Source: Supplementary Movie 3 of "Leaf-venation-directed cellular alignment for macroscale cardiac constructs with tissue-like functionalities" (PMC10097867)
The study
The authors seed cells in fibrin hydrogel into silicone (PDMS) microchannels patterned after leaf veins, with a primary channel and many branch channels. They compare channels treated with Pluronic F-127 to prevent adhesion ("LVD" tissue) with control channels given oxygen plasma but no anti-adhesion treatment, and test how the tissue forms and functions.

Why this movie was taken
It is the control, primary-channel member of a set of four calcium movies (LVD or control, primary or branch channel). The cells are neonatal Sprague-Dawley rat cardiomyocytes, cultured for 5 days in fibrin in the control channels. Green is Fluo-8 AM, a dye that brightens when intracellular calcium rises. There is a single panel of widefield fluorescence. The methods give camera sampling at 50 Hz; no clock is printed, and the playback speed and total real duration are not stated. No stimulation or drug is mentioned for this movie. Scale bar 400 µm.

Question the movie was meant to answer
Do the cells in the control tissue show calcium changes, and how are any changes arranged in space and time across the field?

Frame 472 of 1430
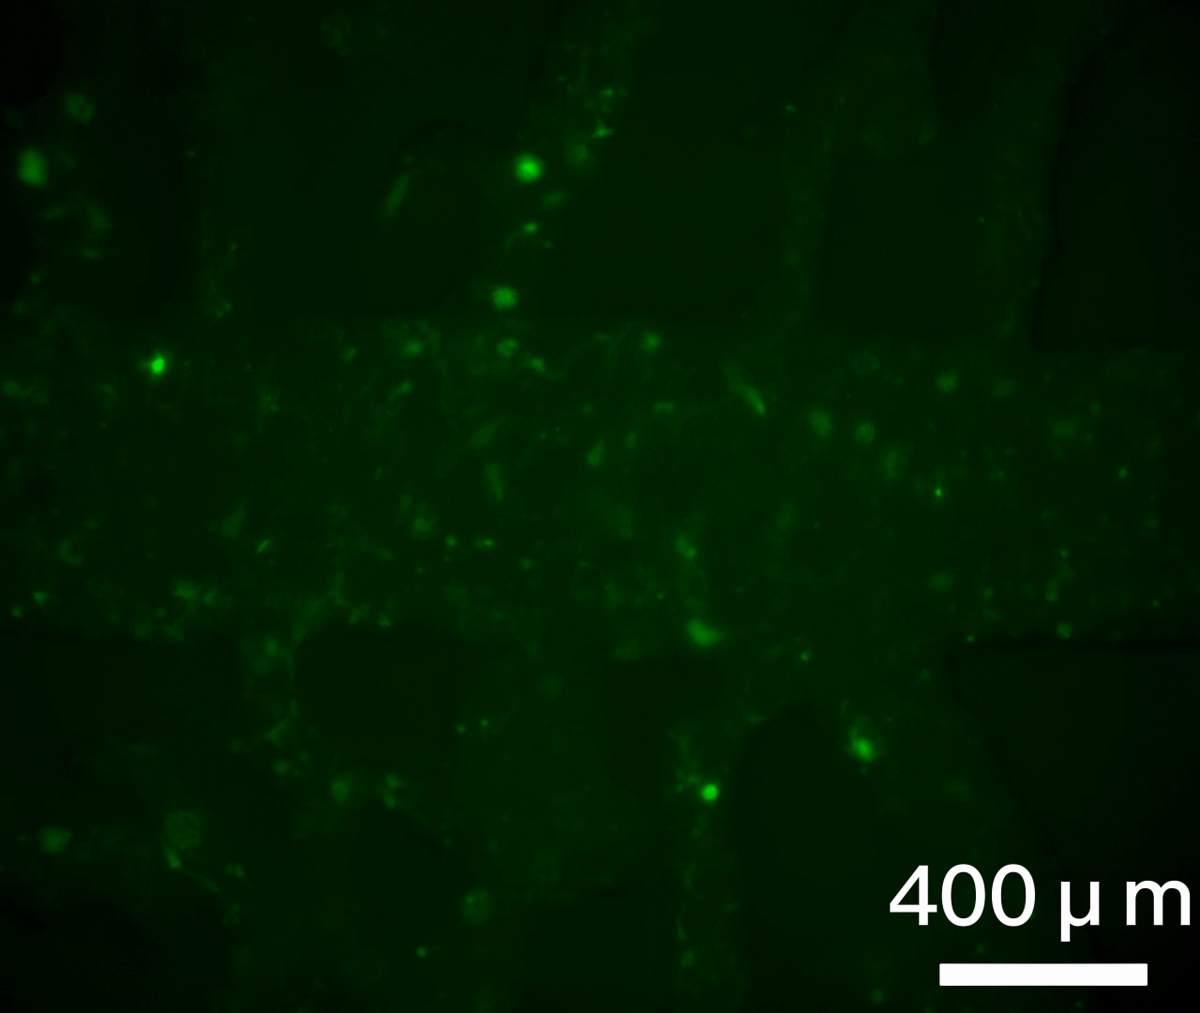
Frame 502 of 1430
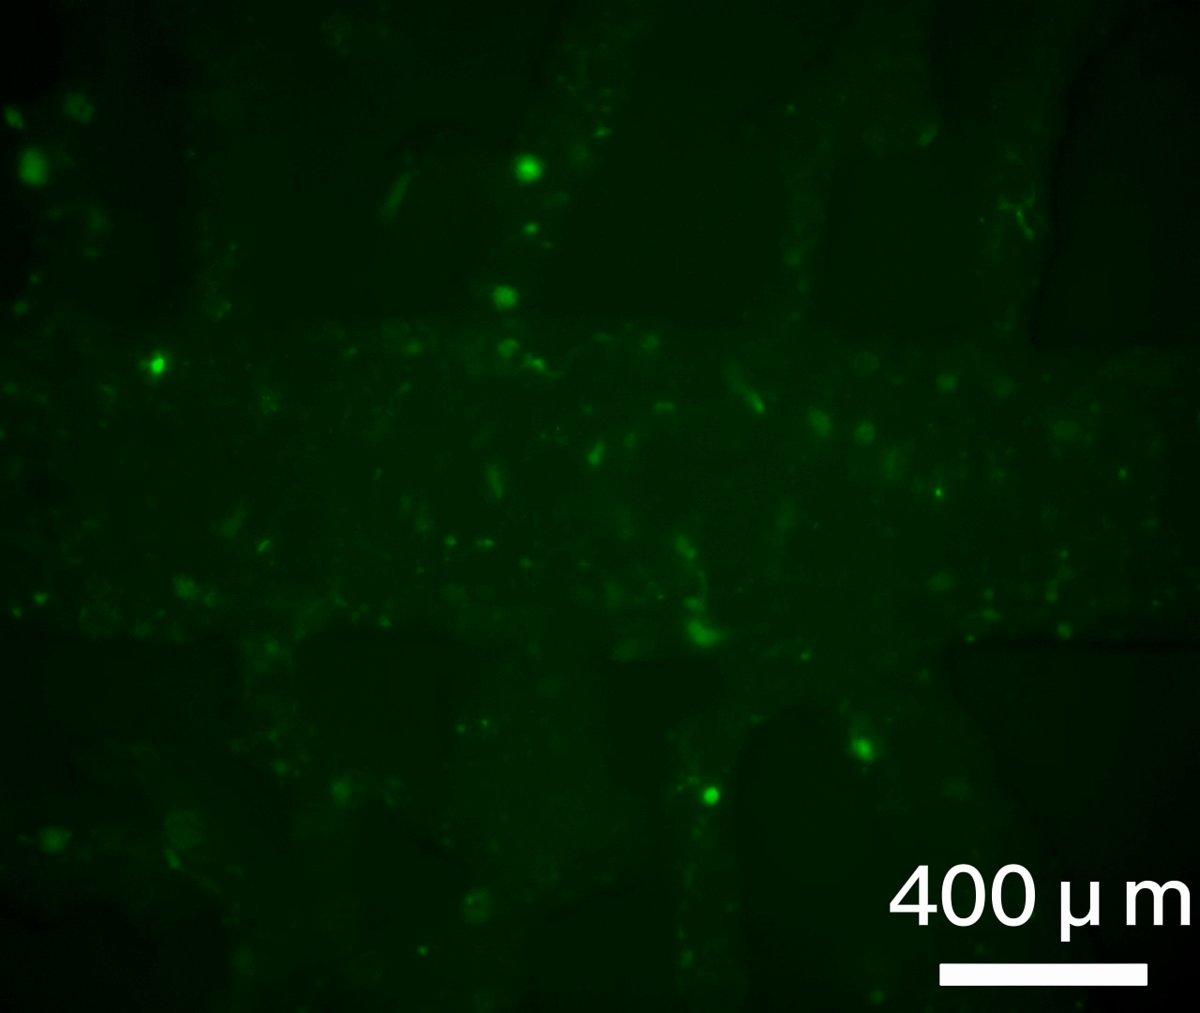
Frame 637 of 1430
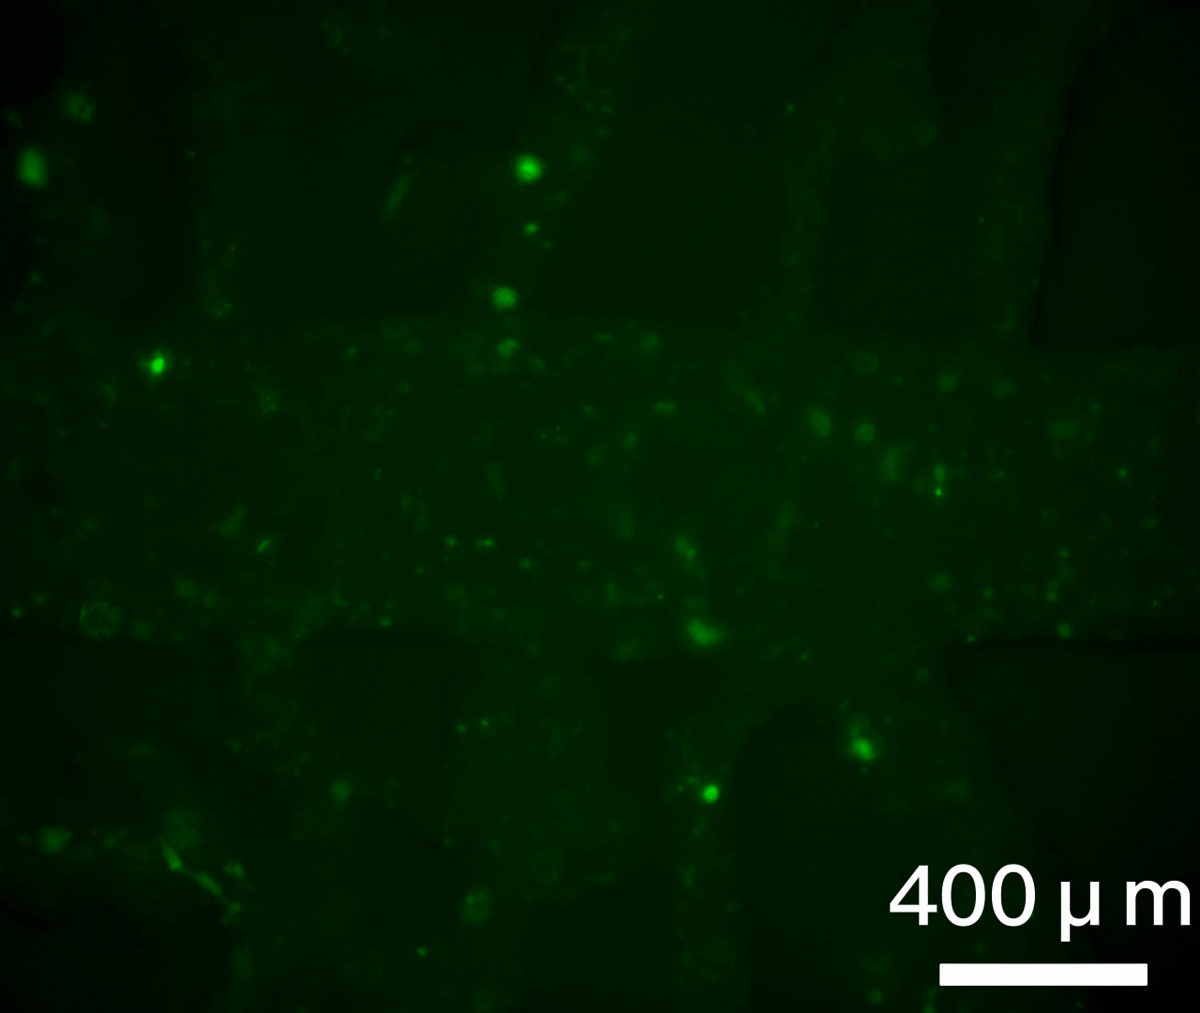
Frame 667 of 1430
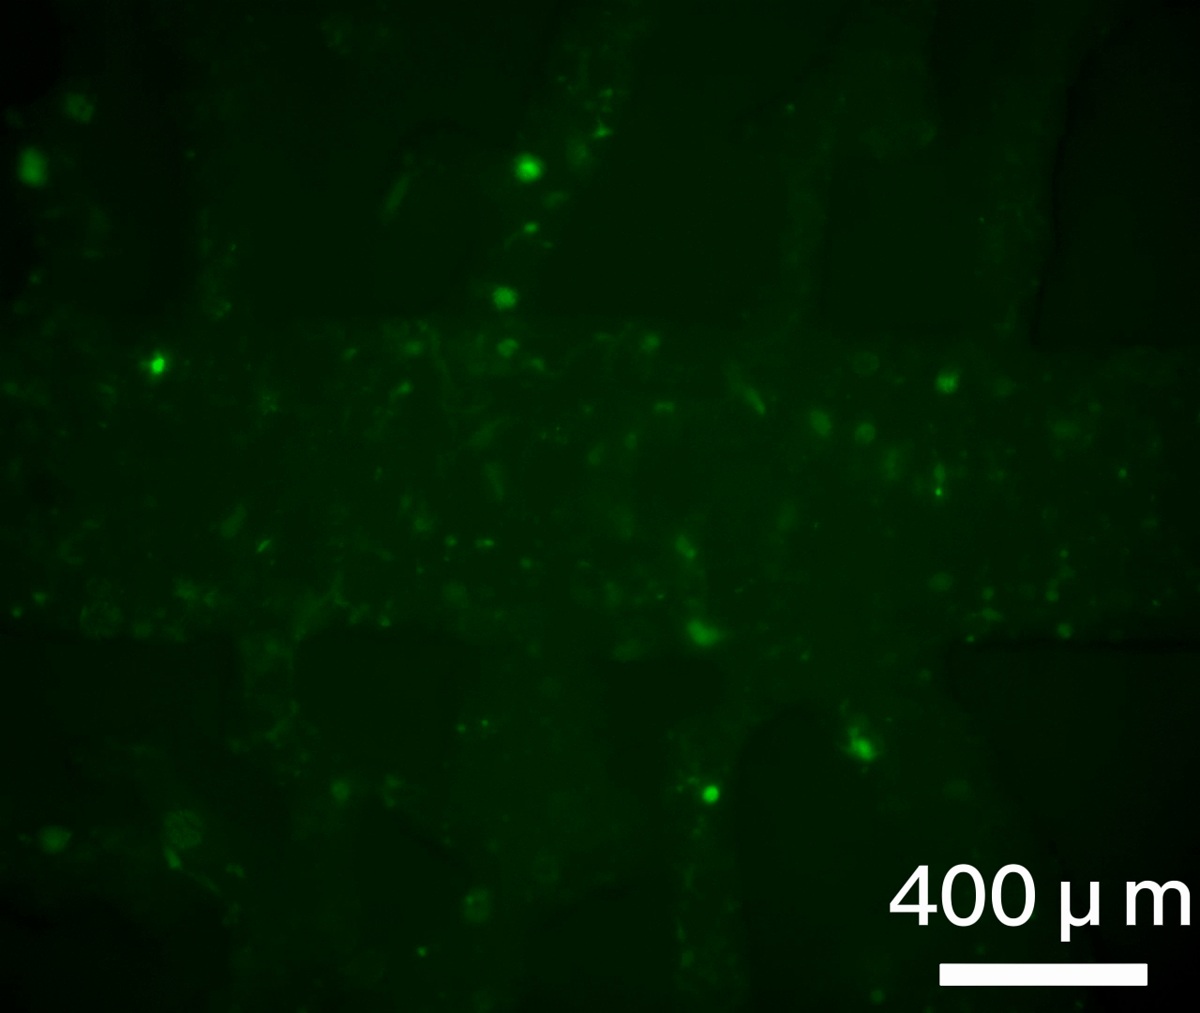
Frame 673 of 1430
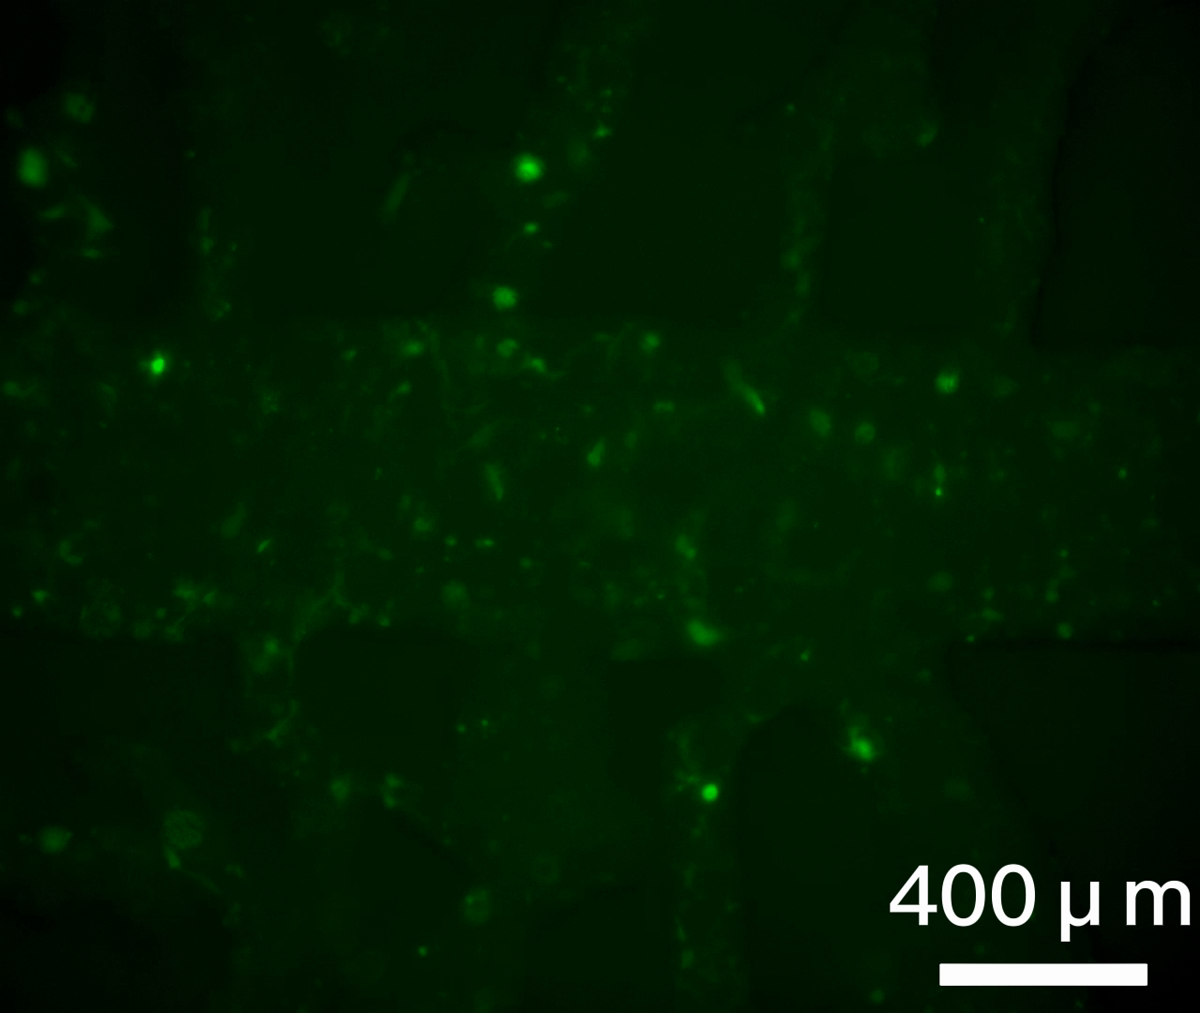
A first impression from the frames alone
Wide-beat intervals fall close to 2:4:2:1 multiples of one unit. The wide events begin near frames 472, 667, 1081, 1273 and 1372. The intervals are 195, 414, 192 and 99 movie frames, or about 2, 4.2, 1.9 and 1 times 99 (a unit of about 14 camera images). The notes mention failed beats for single intervals but never test one hidden clock for the series. Inference: a small pacemaker may fire about every 14 images and often fail to excite the wide channel (variable exit block). A tissue that looks irregular would then have a fairly regular source hidden by poor spread. Four intervals are few, so chance remains a serious alternative.

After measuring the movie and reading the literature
Apparent hidden heart-cell clock is probably chance
Five wide calcium flashes in loosely connected rat heart tissue are spaced almost like multiples of one beat, but such spacing arises by chance in 6 to 10 of 100 random series, and no cell in view was found to keep the supposed beat.

What is missing comes first: no recording of voltage, no longer series and no wider field exists here, so neither a pacemaker nor a block can be shown.

The control channel contains heart cells that are only loosely joined. The spacing reported by the first reader is real. The movie holds 200 distinct images, and 60 of 65 network sites fire in all five wide events. The intervals are 27.5, 57.9, 26.6 and 13.8 images, close to 2:4:2:1.

Four intervals do not make a clock. The unit is about the shortest interval, leaving three to test it, and random intervals fit as well in 6 to 10% of trials. The test can find a clock: three sites in Movie 4 beat every 7-9 images with two longer gaps, p = 0.0005. Neither LVD movie shows the pattern.

A partly blocked pacemaker in view should fire at the missed beats. No pixel does so at all five, and one does at four, as at arbitrary times; stronger planted signals are recovered, weak ones often missed. A lower group fires near three of the five but misses all four earlier ticks and sometimes trails the wide events. Ten of 65 network sites also fire at images 16-20, off the clock.

Do the wide events share one input? The evidence is mixed. An upper-branch group fires just before the network in three of five events only. Three of three right-side sites lead event 151, and none of the three leads events 66, 93 or 178. At the left edge eight of eleven sites lead the last event. Yet the order across the 65 sites is largely shared (Spearman 0.42-0.92), and after correction for 15 comparisons the right-side effect is borderline. I therefore no longer claim clearly different starting places. One irregular source remains a serious rival, and a clock out of view is possible.

The best reading is irregular activity with more than one input, whose intervals fall near multiples by chance. The inputs are inferred from the order of calcium rises at coarse time resolution.

The paper calls this activity disorderly and asynchronous. Its Fig. 4d plots the five events and two extra central beats; I found no interval analysis in the text, Supplementary Information or searched review file. Neonatal rat cells on PDMS are known to show unstable intervals and several activation sites (PMC4452796), and murine cultures show shifting pacing foci (PMC9541716). This is a known kind of behaviour; the hidden clock is unsupported.

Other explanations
1. One irregular source, or one usual entry route, with no clock: about 24%. For: the largely shared activation order, Spearman 0.42-0.92. Against: 3 of 3 right sites early in event 151 only; upper-branch lead in only 3 of 5 events. 2. A regular clock out of view or too faint, often blocked: about 11%. For: the ratios; shared order; weak planted signals missed 59% of the time. Against: chance p 0.06-0.10, no such source in view, 10 of 65 network sites firing off the ticks at 16-20. 3. Lower group 5 (24 sites) as partly blocked driver: about 3%. For: it fires near 3 of 5 missing ticks (shift p 0.04 at +/-2 images; 0.12 at +/-3; shuffle p 0.06 and 0.18) and leads two events by 4 images. Against: 0 of 4 earlier ticks, lags of -4, -4, +2, none, +3, intervals without a unit (p 0.82), six groups tested. 4. Upper branch as driver of all events: about 1%; its train has no 14-image unit (p 0.87) and it trails the fifth event. 5. Frame repetition, illumination or splice artefact: about 1%; images repeat evenly and different cell groups rise at different times.

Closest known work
Nearest opened: PMC4452796, neonatal rat cardiomyocyte monolayers on PDMS with calcium mapping. Same: cells, PDMS, unstable intervals, several activation sites in one recording (2.8 on PDMS, 1.3 on glass, 30 s), with weaker coupling proposed. Differs: flat monolayers, no fibrin channels, no interval-multiple test in the passages read. PMC9541716 (opened): murine cardiomyocyte cultures on electrode arrays; change of interval goes with change of pacing focus, and it cites the preceding paper for shifting foci. PMC8178324 (opened): intervals in cardiomyocyte clusters; no integer-multiple passage found; cites Igelmund 1999 on propagation failures, seen only as a title. PMC5877903 (opened): automaticity model, no passage matched my terms. PMC4325882 and PMC11099791 (not opened): sinoatrial node and block, clinical analogue. Left as new: only that this one 4-interval series in a fibrin channel falls near multiples, which is not significant.

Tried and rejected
Ratio pattern against random intervals with free unit: not significant. Pixel-wide search at missing ticks with real and planted controls: nothing above shifted times. Six groups against missing and backward ticks: only group 5, p 0.04 in one of two windows. One site leading four or more events: none. Ratio test in Movies 1, 2 and 4: no network-wide repeat. My first claim that the five events clearly start in different places was narrowed: within network sites the order is mostly shared, and the exceptions are 3 right-side sites and 11 left-edge sites. The upper-branch value of -1.55 at event 151 in a check is the tail of its beat at 140.

